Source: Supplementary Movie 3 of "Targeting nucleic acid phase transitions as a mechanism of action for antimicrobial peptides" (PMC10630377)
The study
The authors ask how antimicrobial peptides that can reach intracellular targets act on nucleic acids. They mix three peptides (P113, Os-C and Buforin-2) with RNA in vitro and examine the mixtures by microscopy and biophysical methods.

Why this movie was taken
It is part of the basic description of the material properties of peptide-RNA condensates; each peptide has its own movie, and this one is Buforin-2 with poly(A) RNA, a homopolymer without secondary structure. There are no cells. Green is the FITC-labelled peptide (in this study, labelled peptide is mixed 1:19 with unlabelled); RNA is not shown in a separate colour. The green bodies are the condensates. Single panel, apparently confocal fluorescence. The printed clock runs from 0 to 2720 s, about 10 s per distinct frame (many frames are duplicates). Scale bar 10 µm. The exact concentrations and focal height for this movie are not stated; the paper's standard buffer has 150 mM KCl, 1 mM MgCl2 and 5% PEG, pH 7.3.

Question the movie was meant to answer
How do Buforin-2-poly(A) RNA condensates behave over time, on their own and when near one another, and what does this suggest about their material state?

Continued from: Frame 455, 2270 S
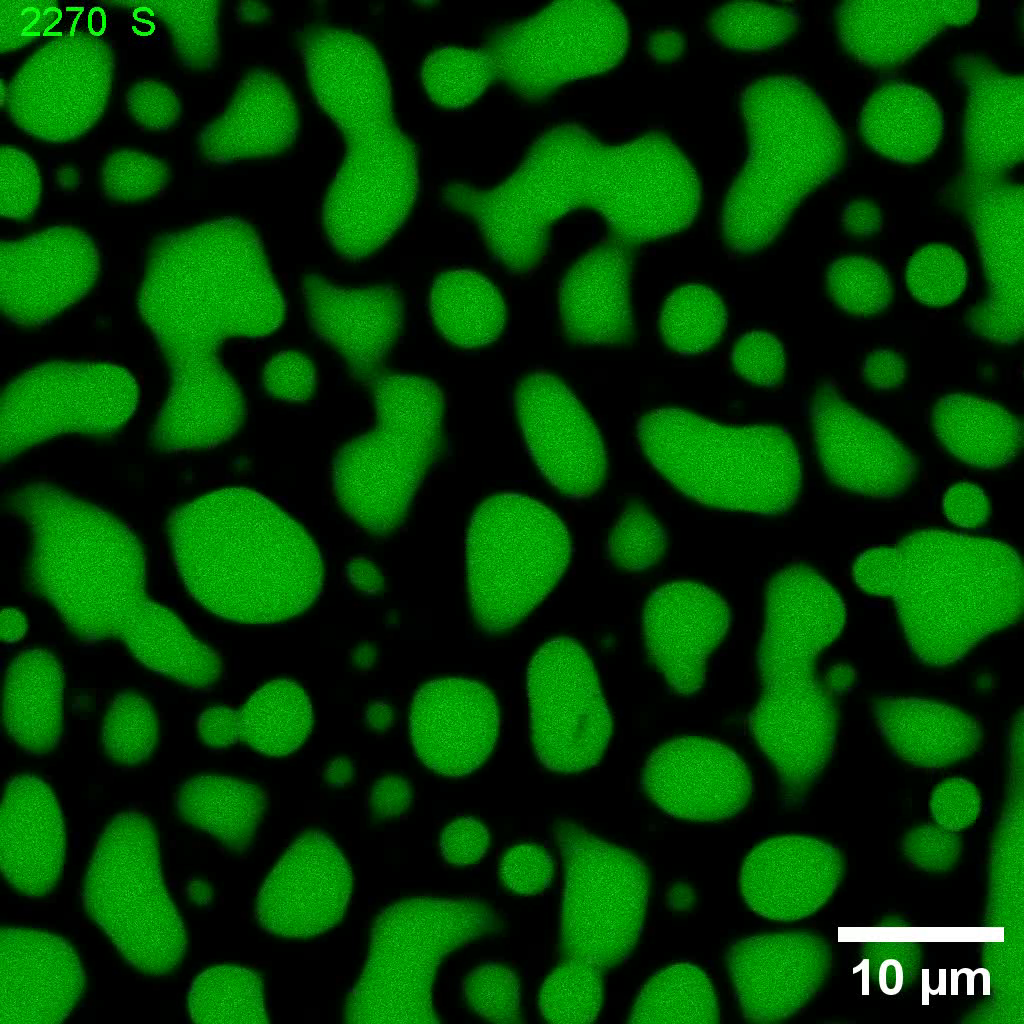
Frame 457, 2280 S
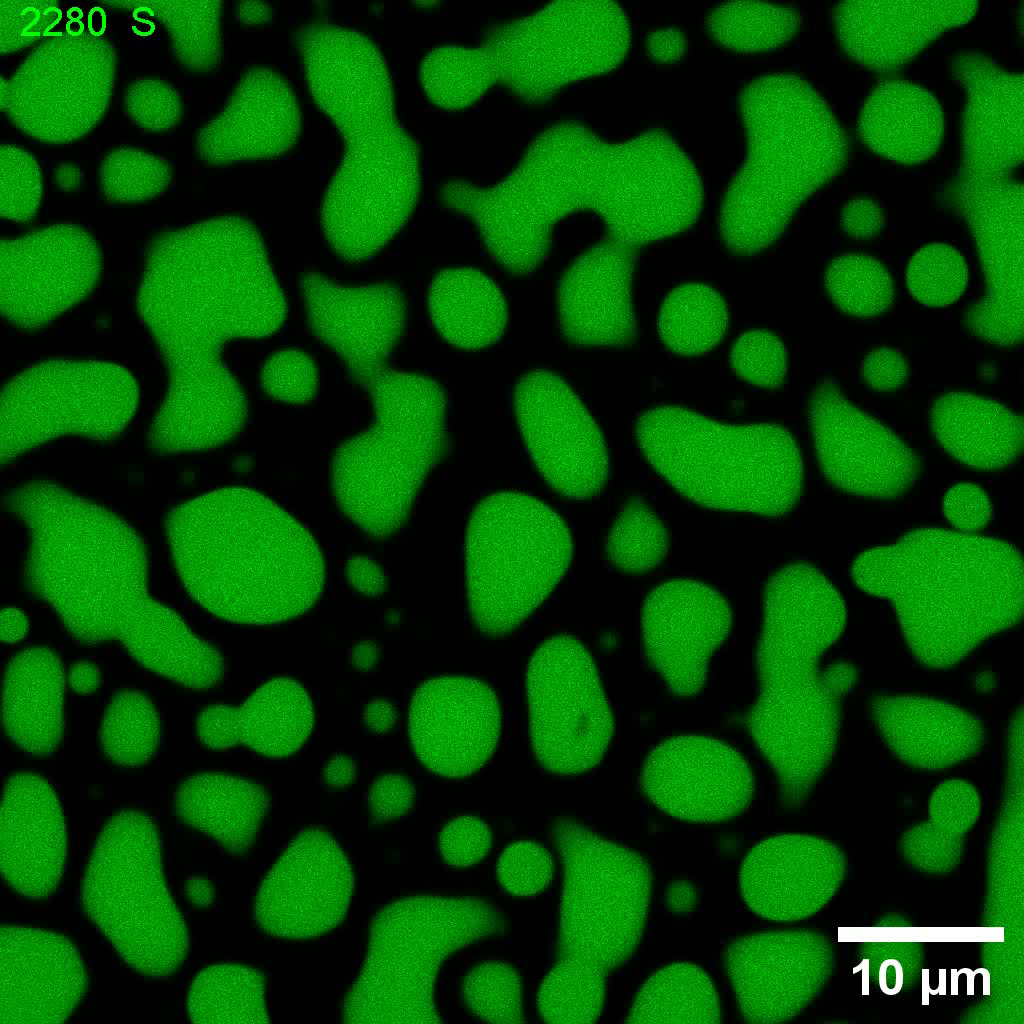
Surface tension is opening a neck between a newly settled peptide-RNA droplet and the dimmer resident below it at lower right. They began to touch at about 2260 s, and in this 10 s step the neck widens from roughly 1–1.5 µm to just over 2 µm. Even now, a newly joined interface reorganises in seconds, which a hardened network should resist.

Most other changes should not be read as flow. At about 2275 s outlines across the field broaden together by about 0.2 µm, and small residents brighten about 1.5-fold, because the imaged plane shifts. The necks of two earlier contacts, one joining a small droplet to its round neighbour at lower left and the other at the top, were already growing slowly; their jump of about half a micrometre here is probably largely the same shift. On the large condensate at the right edge, the neck of a recently joined droplet stays about 2.6 µm wide.

A droplet comes sharply into the plane near the left edge where there was only a faint blur, so condensates still move in the solution above, but one frame cannot show that it has landed. Several close neighbours keep their gaps, including the droplet beside the tall lower condensate.

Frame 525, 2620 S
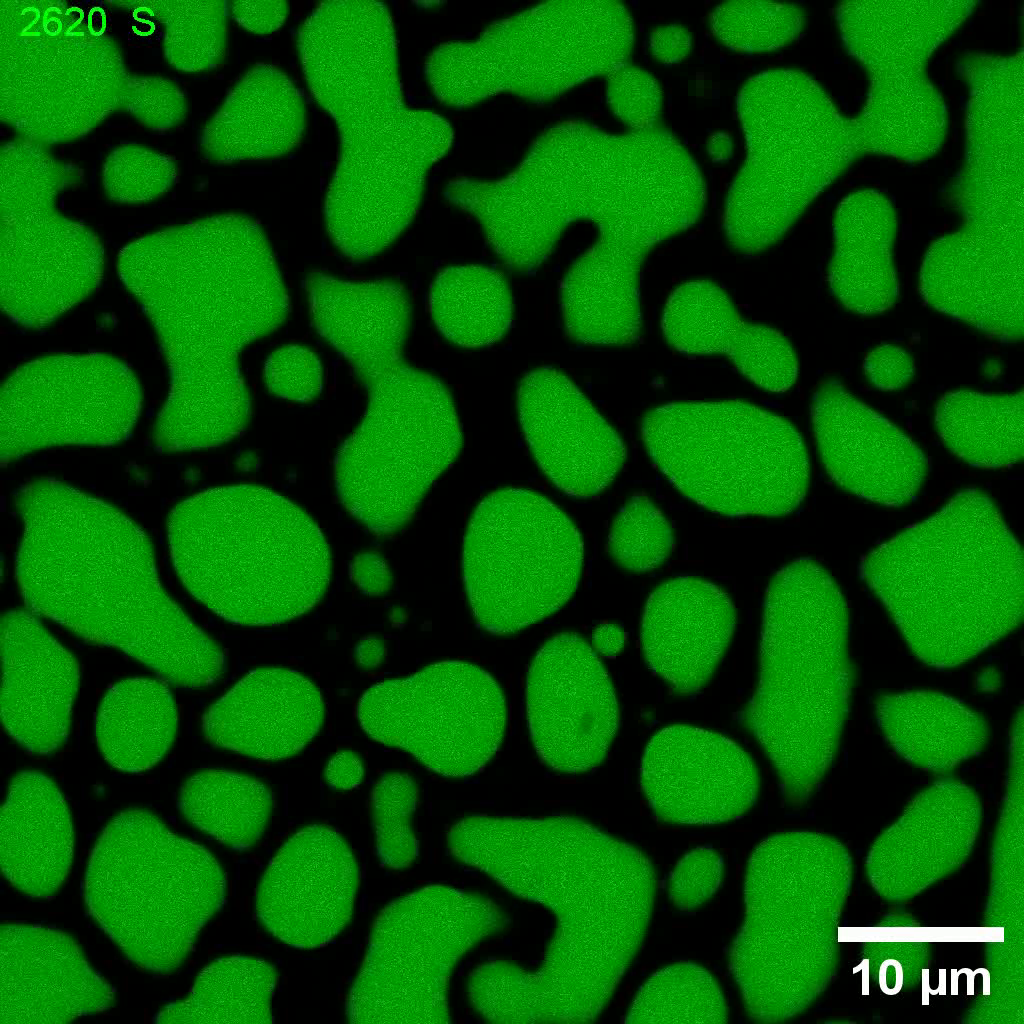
The peptide-RNA liquid is still flowing after more than 40 minutes, but anchored ends now set the shape of the larger bodies. The droplet that kept its gap beside the tall lower condensate widens steadily from 3.4 to 4.3 µm by 2340 s, probably by spreading on the glass or being fed from above, and so closes the gap itself at about 2345 s. By 2395 s its own neighbour has joined too. Both drain into a smooth arm whose tip hardly retracts, and a smaller droplet then joins below to complete a hook. The large condensate at right becomes almost a diamond: a droplet absorbed at its top leaves a corner, and nearly straight edges run between corners. A free liquid would round off, so local pinning at the glass is the likeliest cause.

Newcomers still bridge or swell residents. One landing by 2450 s makes a capsule with its resident by 2620 s. Another settles in the upper centre by 2395 s, keeps its gaps for more than two minutes, then touches both neighbours by about 2600 s. By contrast, the central arch barely changes. Stiffening could contribute there, but fresh necks still fill within one to three minutes, so general hardening remains unsupported.

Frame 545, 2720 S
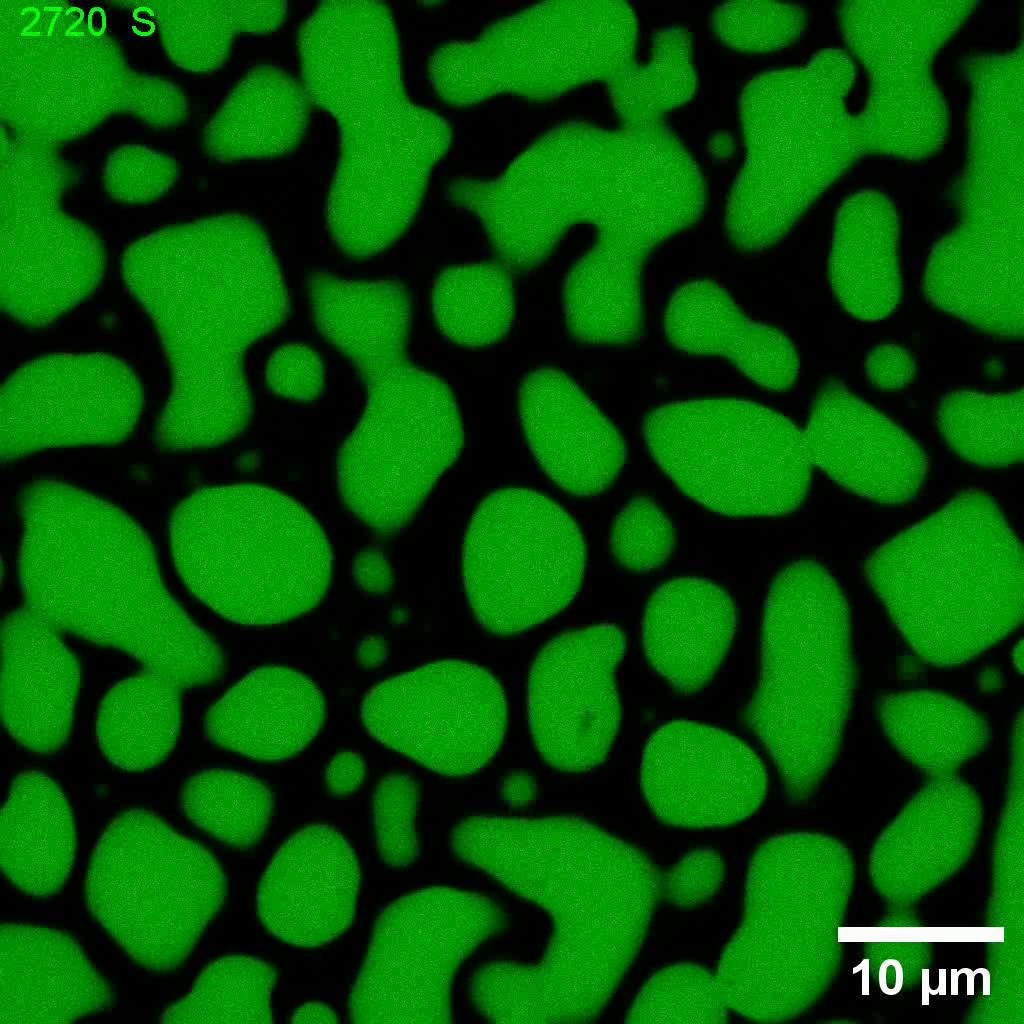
The Buforin-2–poly(A) condensates end the movie as a coalescing viscous liquid whose large bodies remain pinned. A droplet touches the inclusion-bearing condensate by 2635 s and drains into a smooth arm by 2720 s, yet its tip stays near the droplet's original position. At upper right, the capsule's waist fills without shortening. Internal flow with held edges again favours adhesion over general hardening.

Long-lived neighbours also still fuse once something brings them together. The large oval right of centre and the tailed body beside it had kept a gap of about 0.8–1 µm for more than five minutes. Between about 2650 and 2670 s the tailed body's flank bulges and narrows the gap to about 0.2 µm, perhaps because a droplet from above merged into it, while the oval hardly changes. They touch by about 2690 s and share a clear neck by 2720 s, so aged interfaces remain able to merge. Supply has not stopped either: a droplet landing in the upper centre by 2655 s blends into the bridge there, and another lands at upper right by 2705 s and quickly joins its host.

Crowding now links neighbours into networks. Slow stiffening cannot be excluded by shape alone; photobleaching recovery could test internal mobility directly.

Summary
Buforin-2, an arginine-rich cationic peptide, and poly(A) RNA are held in a dense phase, probably by many weak, reversible charge contacts, with PEG crowding favouring demixing. At 0 s this phase already forms mostly round droplets up to about 2 µm across, covering about 5% of the imaged plane. By 340 s, droplets arriving from solution supply much of the new material, and touching condensates merge. By 1020 s, merging has built capsules, arches and a mass about 11 µm long. From 1360 to 1700 s, necks fill faster than outer ends retract, leaving rods, chains and a triangular body with an almost fixed arm tip. From about 2040 s, newcomers increasingly bridge or swell residents, and a fresh neck reaches about 2 µm within 20 s of first contact. At 2720 s, large anchored bodies cover nearly 60% of the plane, some joined into networks, and fusion continues. Coarsening thus comes mainly from settling and coalescence. Partial anchoring to the glass probably explains why many large bodies stay non-round.

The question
The movie answers partly. Alone, most condensates stay in place. Small unmerged ones dim and brighten together as the imaged plane shifts, so their apparent sizes are not a record of growth. Near one another condensates show no clear attraction across a gap; contact comes when a newcomer lands between them or one body widens. After contact they generally form a neck, blend and partly round up. This supports a viscous liquid that wets and pins to the surface. The best evidence is the four-droplet chain at 1700 s becoming a smooth body by 2280 s, a pair at lower right going from first contact near 2260 s to a neck about 2.5 µm wide by 2300 s, and long-lived neighbours fusing by 2720 s. Capsules that widen while barely shortening show the pinning. The movie cannot separate viscosity, elasticity and adhesion, or exclude slow stiffening, and it gives no direct measure of molecular exchange.

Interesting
First, one condensate keeps a dim inclusion from 1020 to 2720 s, at nearly the same place while its host merges and reshapes. From about 1300 s it stays about 30% dimmer than its host, over an area of roughly 0.5–0.8 µm². It could be trapped dilute solution held at the glass, a non-wetted patch, or a peptide-poor, RNA-rich pocket. I am confident that it persists, but not what it is. Labelled RNA, a small soluble dye and z-stacks would distinguish these.

Second, submicrometre droplets survive for many minutes beside much larger bodies, and several that fade regain signal when the plane shifts back. Ripening may be slow because little peptide or RNA crosses the dilute phase. Confidence is moderate, since settling and focus confuse sizes. Tracking droplet volumes in z-stacks after settling ends would test it.

Third, some neighbours keep narrow gaps for minutes: the large oval left of centre and the elongated mass beside it remain separate from 2280 to 2720 s, and another pair held a gap of about 1 µm for more than five minutes until one flank suddenly bulged. Pinned edges probably prevent contact; charge repulsion is a weaker possibility. Confidence is low to moderate. Non-adhesive glass, varied salt and optical-tweezer contact could separate these causes.

